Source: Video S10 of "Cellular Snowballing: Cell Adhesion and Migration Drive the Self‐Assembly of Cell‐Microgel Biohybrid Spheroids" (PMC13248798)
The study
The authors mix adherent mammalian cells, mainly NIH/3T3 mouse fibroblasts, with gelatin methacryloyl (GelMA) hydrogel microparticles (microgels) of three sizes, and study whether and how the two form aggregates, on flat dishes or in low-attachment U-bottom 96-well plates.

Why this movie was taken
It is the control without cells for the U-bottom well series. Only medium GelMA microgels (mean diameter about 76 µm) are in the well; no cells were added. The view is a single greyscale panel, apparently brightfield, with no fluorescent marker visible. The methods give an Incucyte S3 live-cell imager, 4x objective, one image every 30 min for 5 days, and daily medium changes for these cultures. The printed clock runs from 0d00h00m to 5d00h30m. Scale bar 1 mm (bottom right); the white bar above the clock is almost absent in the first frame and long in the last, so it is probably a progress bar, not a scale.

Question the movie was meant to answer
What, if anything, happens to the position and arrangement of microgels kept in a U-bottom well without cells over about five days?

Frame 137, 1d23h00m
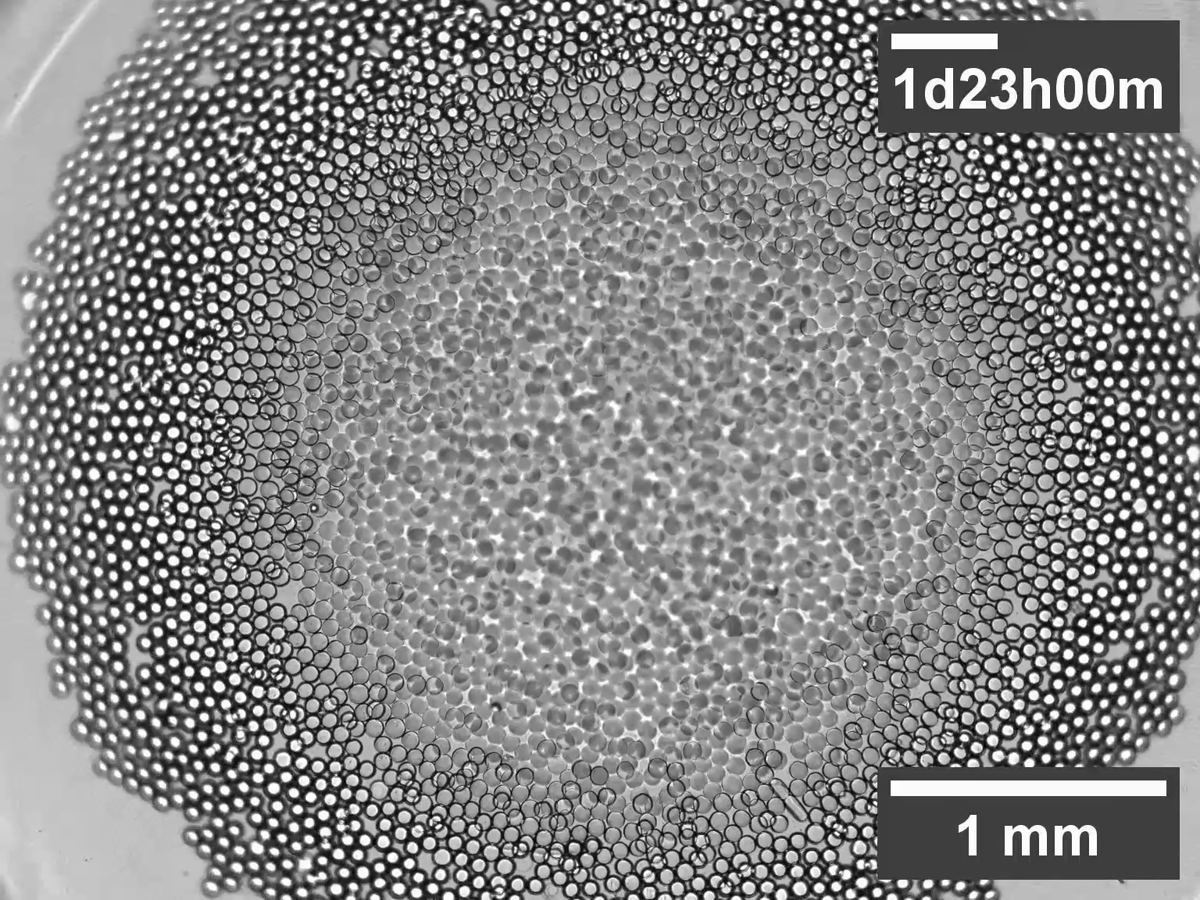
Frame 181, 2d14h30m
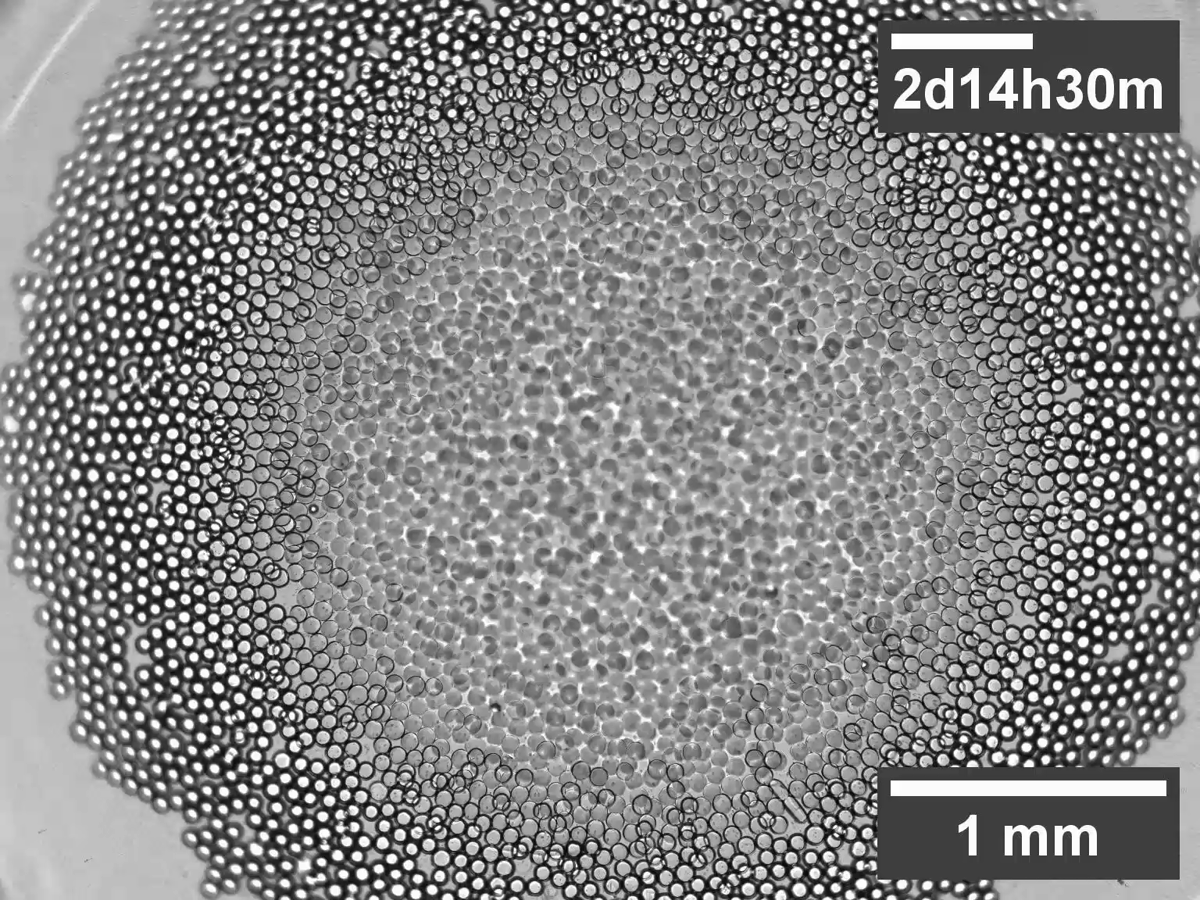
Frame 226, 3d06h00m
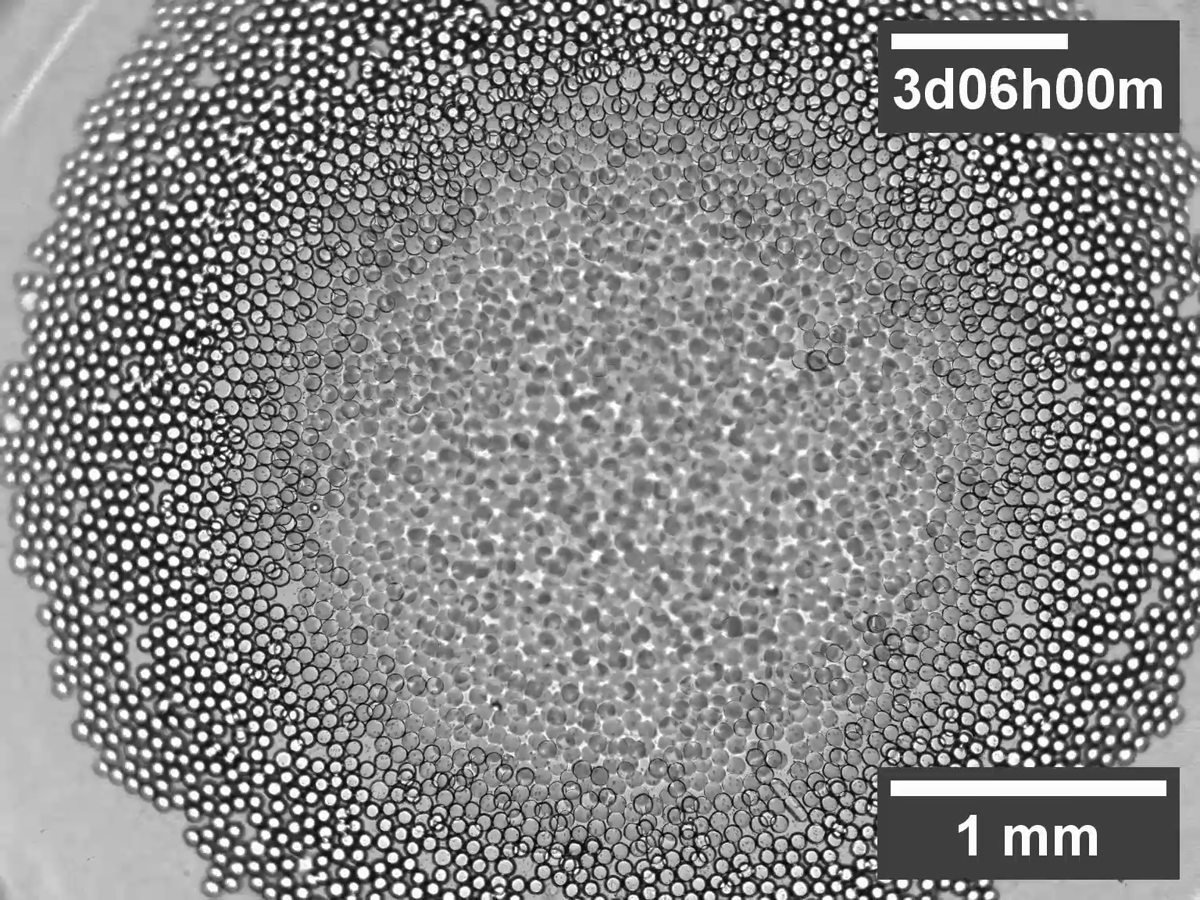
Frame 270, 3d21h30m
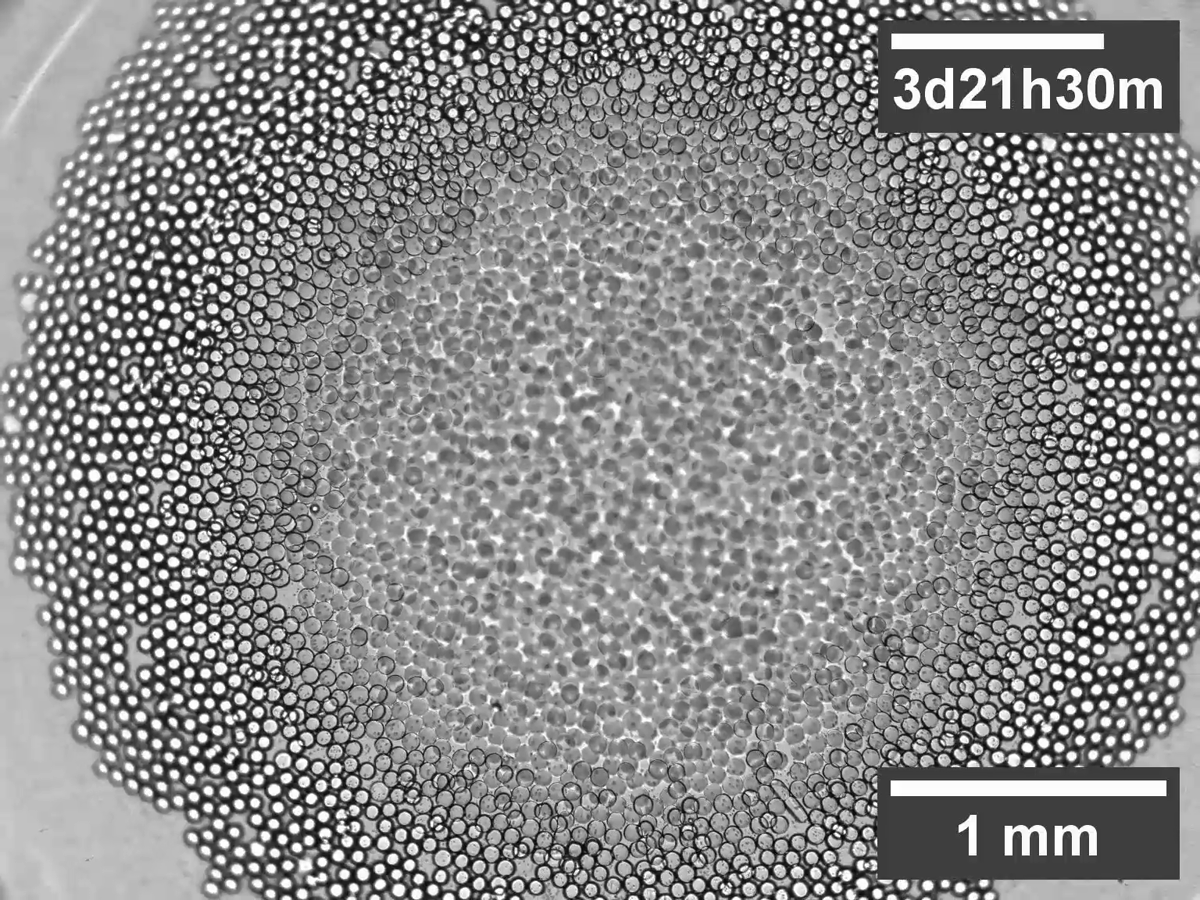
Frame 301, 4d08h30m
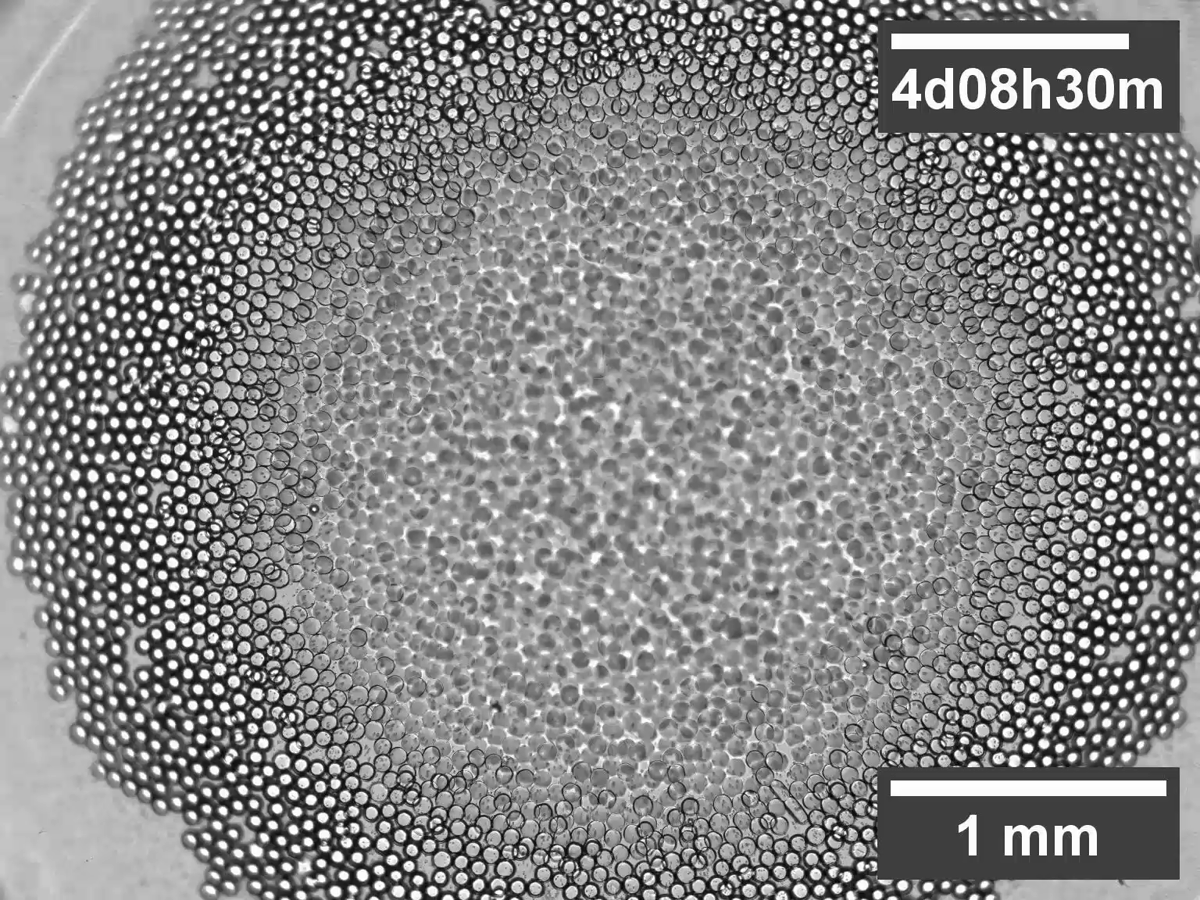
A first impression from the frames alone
A confined patch of microgels moves in bouts for days in a well said to have no cells. Seen: a few spheres creep by about 1d18h. From about 2d06h a dark ring or crescent appears, fades within hours and returns. Spheres then change neighbours, a bright gap opens, and some spheres take on the sharp outlines of spheres higher up the wall. They flatten and rise again until about 4d15h, while the rest of the bed holds. Known: gravity and friction can cause slips, but these should be one-way and downhill; thermal motion is negligible at this sphere size. Inference: something pushes or pulls locally and intermittently. A few stray contaminating cells, microbial or other gas release, or a motile contaminant could do this. If cells are the cause, the control is not strictly cell-free, and the patch shows what very few cells can do to a jammed bed. No cell or bubble can be identified.

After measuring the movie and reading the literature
Local stirring in a supposedly cell-free microgel bed
In the one filmed U-bottom control well said to hold only gel beads, one patch about 0.3-0.4 mm wide kept rearranging for days while the rest of the bed barely moved; a few stray living cells are the likeliest but untested cause.

What drives the event below is untested: no stain, fluorescence, inhibitor, culture or replicate movie is available, and no object in the patch can be identified as a cell.

The movie is the control meant to show that gelatin beads do nothing without cells. Almost the whole bed does nothing. One patch, 1 in 1 well, about 0.3-0.4 mm wide at the upper-right edge of the bottom zone, does not keep still. It is the only hot spot in the variance maps. In 10 of 10 windows the least self-similar of 1242 tiles lies in it or on its flank, already at frames 13-37. The first reader's event is real but starts earlier: weak change on day one, strong rearrangement from about frame 157 to 290, quiet by 325-337. At its height, correlation falls to 0.28 while 15 tiles at equal radius stay at 0.96 or above. In 4 of 4 control areas no point moves 2 px, though the tracker recovers an imposed 3 px shift at 196 of 196 points.

Beads change neighbours and gaps open. About seven sharp-rimmed beads appear at 221-228 and are gone by 236. At one point the rim is as dark as those up the wall, then fades, which fits a reversible rise; but only 2 of 6 points clearly fit, so lifting is inferred. By step, 13 go inward, 8 outward and 18 neither. Motion is unrelated to global image shift, with a weak link to control activity. A passive slip at the left rim, frames 310-316, happens once.

A few stray adherent cells are the best candidate, about 60%. The paper says cells on microgels cause localized oscillatory rotation, and its well with cells decorrelates at 4 of 4 sampled places. Against: surrounding beads show no steady inward pull, and the suggestive oval body and links are not diagnostic. Well-wide specks do not favour microbes, since wells with cells gain them, and beads were UV-disinfected.

The paper reports 'no movement' for S10. Its whole-bed radius (S18E, n = 8) could not detect this patch, and Figure S19's cell-free images are too small. The paper's main conclusion is unaffected. Closest opened outside paper: PMC9773234, cells pulling free-packed particles. Left as new is the persistent confined patch in a control. The GFP channel of this well, if recorded, is the first check, provided stray cells carry the label.

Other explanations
1. Motile or growing microbe or protist, about 13%. For: specks spread over the bed from about frame 126-150. Against: specks also rise in S9 (21 at frame 200, 472 at 347) and S7 (37 to 218); medium has antibiotics and microgel preparation includes antibiotics and UV disinfection; no hyphae seen.
2. Gas bubble, about 7%. For: thick dark ring at 219-230; tiny buoyancy could lift a bead (my estimate). Against: ring has bead size and bead-like interior, neighbours share the rim, motion lasts days and goes several ways.
3. Passive slip, settling, medium change or handling, about 9%. A one-time slip does occur at the left rim, frames 310-316. Against for the patch: repeated moves in both directions; unrelated to global shift (rho 0.10, p 0.25); only 9 of 37 moving steps had a global shift above 1 px. In its favour: weak correlation with control activity (rho 0.18, p 0.04), and slightly more steps inward than outward (13 against 8).
4. Focus, compression or debris over unmoved beads, about 4%. Against: beads change neighbours, gaps persist, equal-radius tiles stay at 0.96 or above. Compression may create textures inside the patch.
5. Something else, about 7%.

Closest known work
PMC13248798 (source, opened): adherent cells translate and rotate microgel aggregates, and cells on microgels cause localized oscillatory rotation; lowest seeding 7,500 per well. Same, if cells are the cause: beads moved by adherent cells. Differs: 1 patch in a nominally cell-free packed bed, unreported.
PMC9773234, Cell Response in Free-Packed Granular Systems (opened, selected passages): adipose stem cells pull free-packed particles (14-20, 38-45, 85-105 µm); its model predicts that larger particles resist pulling, which speaks somewhat against one or two cells moving 76 µm beads, although those particles are denser than gel. Differs: seeded cells, polystyrene or glass; no confined patch followed for days.
PMC13247424, PMC13738559: listed in search only, not opened. Five searches listed no same observation.
Left as new: persistent, confined, intermittent rearrangement in a control bed; its cause is unproven.

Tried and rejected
Steady contraction or expansion around the patch: radial shifts mostly below 1 px, changing sign, like controls; this went against a simple pulling reading. Direction by step gives 13 inward, 8 outward, 18 neither of 39, so no clear bias either way. Rim darkness as height: 2 of 6 points clearly fit, 1 partly, 3 do not. Specks as proof of microbes: rejected, S7 and S9 gain them. Speck count in the main-movie ring was dominated by bead edges and focus and is not used. Background strip of this movie showed no rise in specks (1 throughout). Plate disturbance: no link to global shift, weak link to control activity. Second weak site (430,720) in some early windows: no comparable rearrangement on inspection. Dark grains near (778-792, 368) from frame 10: similar blobs elsewhere, not an identified agent. S4 is a poor match (flat, sparse).

